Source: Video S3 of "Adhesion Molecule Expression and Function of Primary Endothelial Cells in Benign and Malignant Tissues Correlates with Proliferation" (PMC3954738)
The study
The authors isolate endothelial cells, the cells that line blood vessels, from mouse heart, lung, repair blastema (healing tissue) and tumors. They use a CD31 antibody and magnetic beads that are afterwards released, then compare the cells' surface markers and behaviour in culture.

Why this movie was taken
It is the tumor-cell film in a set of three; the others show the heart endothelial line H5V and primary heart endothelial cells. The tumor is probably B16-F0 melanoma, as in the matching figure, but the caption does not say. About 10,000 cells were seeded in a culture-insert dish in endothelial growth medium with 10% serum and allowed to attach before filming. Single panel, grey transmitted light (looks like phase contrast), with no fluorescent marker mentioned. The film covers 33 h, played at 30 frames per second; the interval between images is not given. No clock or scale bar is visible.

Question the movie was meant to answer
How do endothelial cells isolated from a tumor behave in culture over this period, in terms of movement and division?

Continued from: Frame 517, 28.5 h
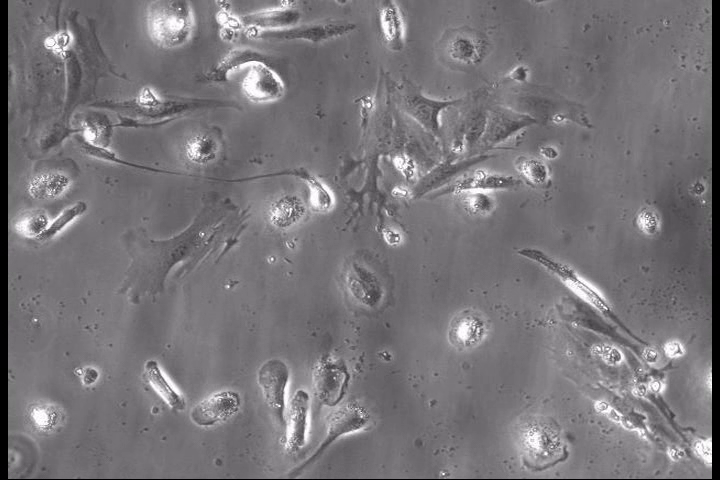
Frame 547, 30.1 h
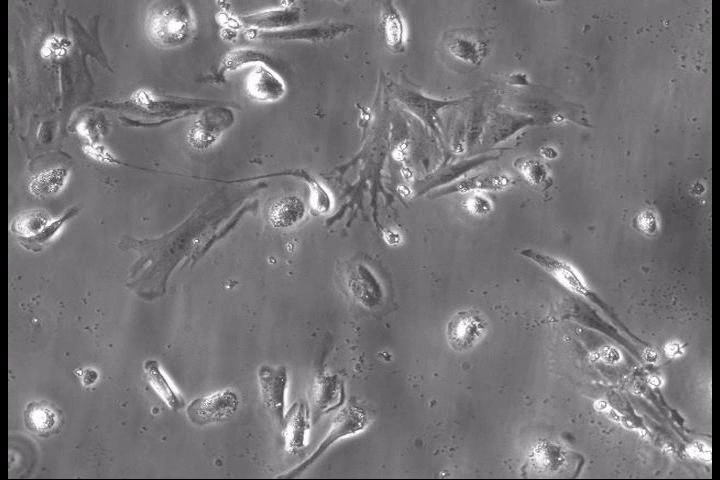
The tumor-derived cells remain highly protrusive at 30 h, and two of them now push new fronts onto neighbors. The skirted cell concentrates its spreading into one lobe from 29.0 h, opposite the migrating cell's tail; the lobe widens and reaches the elongated cell above by about 29.9 h. Rac-driven actin assembly has probably gathered there, though the granular body barely follows.

The formerly long-tailed cell extends toward its granular neighbor again, so its retreat there was only temporary. Its separate strands merge into one long edge, its upper lamella reaches the migrating cell's tail by 29.6–29.9 h, and the whole cell narrows along that axis.

The migrating cell's tail is giving way. Its middle thins to a barely visible thread from about 28.9 h, and its thick, dark base beside the old partner collapses into a bright granular mound between 30.0 and 30.1 h, probably as adhesion fails under myosin tension. The base ran on into the tail, and no separate body could be seen there before, so the mound is most likely cytoplasm of the migrating cell's own rear. The thread still spans the gap and the head gains almost nothing, so this is not yet rear release. In the central group, one cell's branched ribs lengthen. No division is visible.

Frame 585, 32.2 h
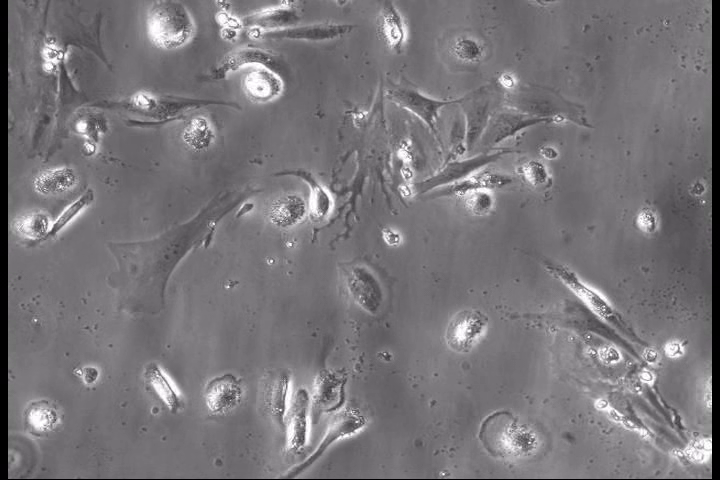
The migrating cell finally releases its rear. The long tail breaks in its thinnest stretch at about 30.2–30.4 h, leaving a short curved process behind the head that slowly shortens. The mound stays beside the old partner and shrinks to a bead by about 31 h, as a stranded piece of the rear would. The head barely advances once freed, and it had already been nearly stalled for some ten hours, so tail tension was not its main brake, as I had suggested. Its front may generate too little traction, or contact may hold it back, since the head is curled against the granular neighbor.

The anchored spindle loses its free foot to a thread by 30.5 h, and its body then slides toward the group, consistent with myosin contraction after adhesion failed. The cell beneath it extends a thin process outward.

The formerly long-tailed cell concentrates protrusion into a broad fan away from its granular neighbor, while its opposite end narrows and breaks up. The skirted cell withdraws its lobe by about 31.7 h, and the rounded cell beside the lower-right group collapses, then spreads on another side.

No division is visible over 32 h: these tumor-derived cells are highly motile in shape, but mostly poor travelers.

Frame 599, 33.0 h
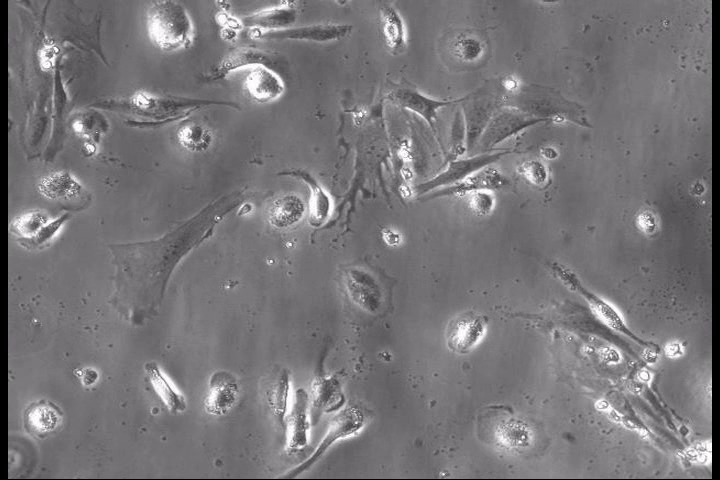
The tumor-derived cells end the film still exchanging fronts. The slim spindle at the left edge withdraws its upper end and shortens from about 32.5 h, while the rounded cell touching it widens a thin rim at its base. From 32.6 h the oval granular cell above spreads a one-sided lamella toward the vacated space. The spindle's retreat may have relieved contact inhibition, though independent cycling is equally possible.

The skirted cell throws out a lobe at 32.3 h and loses it by 32.6 h, so adhesion still fails to hold its protrusions. The anchored spindle's body slides farther toward the group, its free end thinning behind it. Near the formerly long-tailed cell's narrow end, a small fragment rounds up, probably cytoplasm stranded during retraction, while the fan stays broad.

No cell visibly divides in 33 h. Protrusion is vigorous, but sustained travel is rare. Weak adhesion and competing fronts probably limit it; recovery from isolation might explain the absent divisions.

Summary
Tumor endothelial cells crawl when actin assembly extends a thin lamella, adhesions hold it, myosin pulls the body forward and the rear lets go. Here these steps were often poorly coupled. At 0 h the sparse cells ranged from round to strongly polarized. Over the first 10 h they extended lamellae, but many swapped fronts, and the long-tailed cell reeled in its tail and repolarized (9.3–10.8 h). From about 9 to 19 h, one cell left its partner and traveled past a skirted neighbor, trailing a long tail. It made about 85% of its whole advance by 18.8 h, then nearly stalled, and the breaking of its tail at about 30.2–30.4 h did not restart it. Several rounded cells spread and collapsed repeatedly; in the skirted cell this came roughly every 1.1–1.5 h over the first 7 h and was shallower after about 8 h. The central group instead flattened and stayed spread, although one of its spindles pulled away from its neighbors at 15–17.5 h. By 33.0 h the long-tailed cell had a broad fan and had shifted modestly, while many rounded cells remained near their starting places. Rac and myosin roles are inferred, not shown.

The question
The movie answers partly. For movement, it is clear: the cells change shape constantly, but travel is uneven. The cell leaving its pair is the best migrator (9.3, 18.8 h), whereas the rounded cells and the anchored spindle stay close to home (0.0, 33.0 h). For division, I saw no rounding followed by two daughters. The one abrupt rounding, at 16.0–16.4 h, left a single compact body for hours, so it is more likely detachment or death than mitosis. The companion film of the H5V line, also 33 h long, shows what division looks like in this kind of imaging: cells round up brightly for about half an hour and split, many times over. The same event would have stood out here among isolated cells, although divisions inside crowded groups could be hidden, and cells enter and leave the field. Cultured tumor endothelial cells have been reported elsewhere to proliferate and migrate more than normal ones (reviewed in PMC6826555); this field shows the motility but not the division. One unlabeled field cannot confirm identity, and H5V is an established line, so the contrast does not show that the behavior is tumor-specific.

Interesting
1. Rounded cells repeatedly spread and collapse, about once an hour in the clearest case. Protrusion may outrun adhesion, perhaps because of isolation damage or unsuitable matrix. In other cells, whole-lamellipodium cycles take about 10 minutes (PMC3914813), so these are slow. The cycles are clear; the cause is uncertain. Compare fibronectin, collagen and gelatin coatings while imaging paxillin and a Rac reporter.

2. Cells in the central group flatten lastingly, while many isolated cells stay round (0.0 versus 25.3 and 33.0 h). Junctions or shared deposited matrix might promote spreading, although healthier cells could simply cluster. Moderate confidence in the pattern, low in the cause. Plate cells singly or in pairs on micropatterns, with VE-cadherin blocked or with conditioned matrix.

3. Losing its long tail did not speed the migrating cell, which had stalled some ten hours earlier. Weak traction at the front, or contact with the granular neighbor it curls around, may limit it rather than rear tension. This is one cell, so confidence is low. Cut tails with a laser in cells with and without a neighbor ahead, and measure speed and traction force. CD31 and VE-cadherin staining after filming would test whether such differently behaving cells are all endothelial.

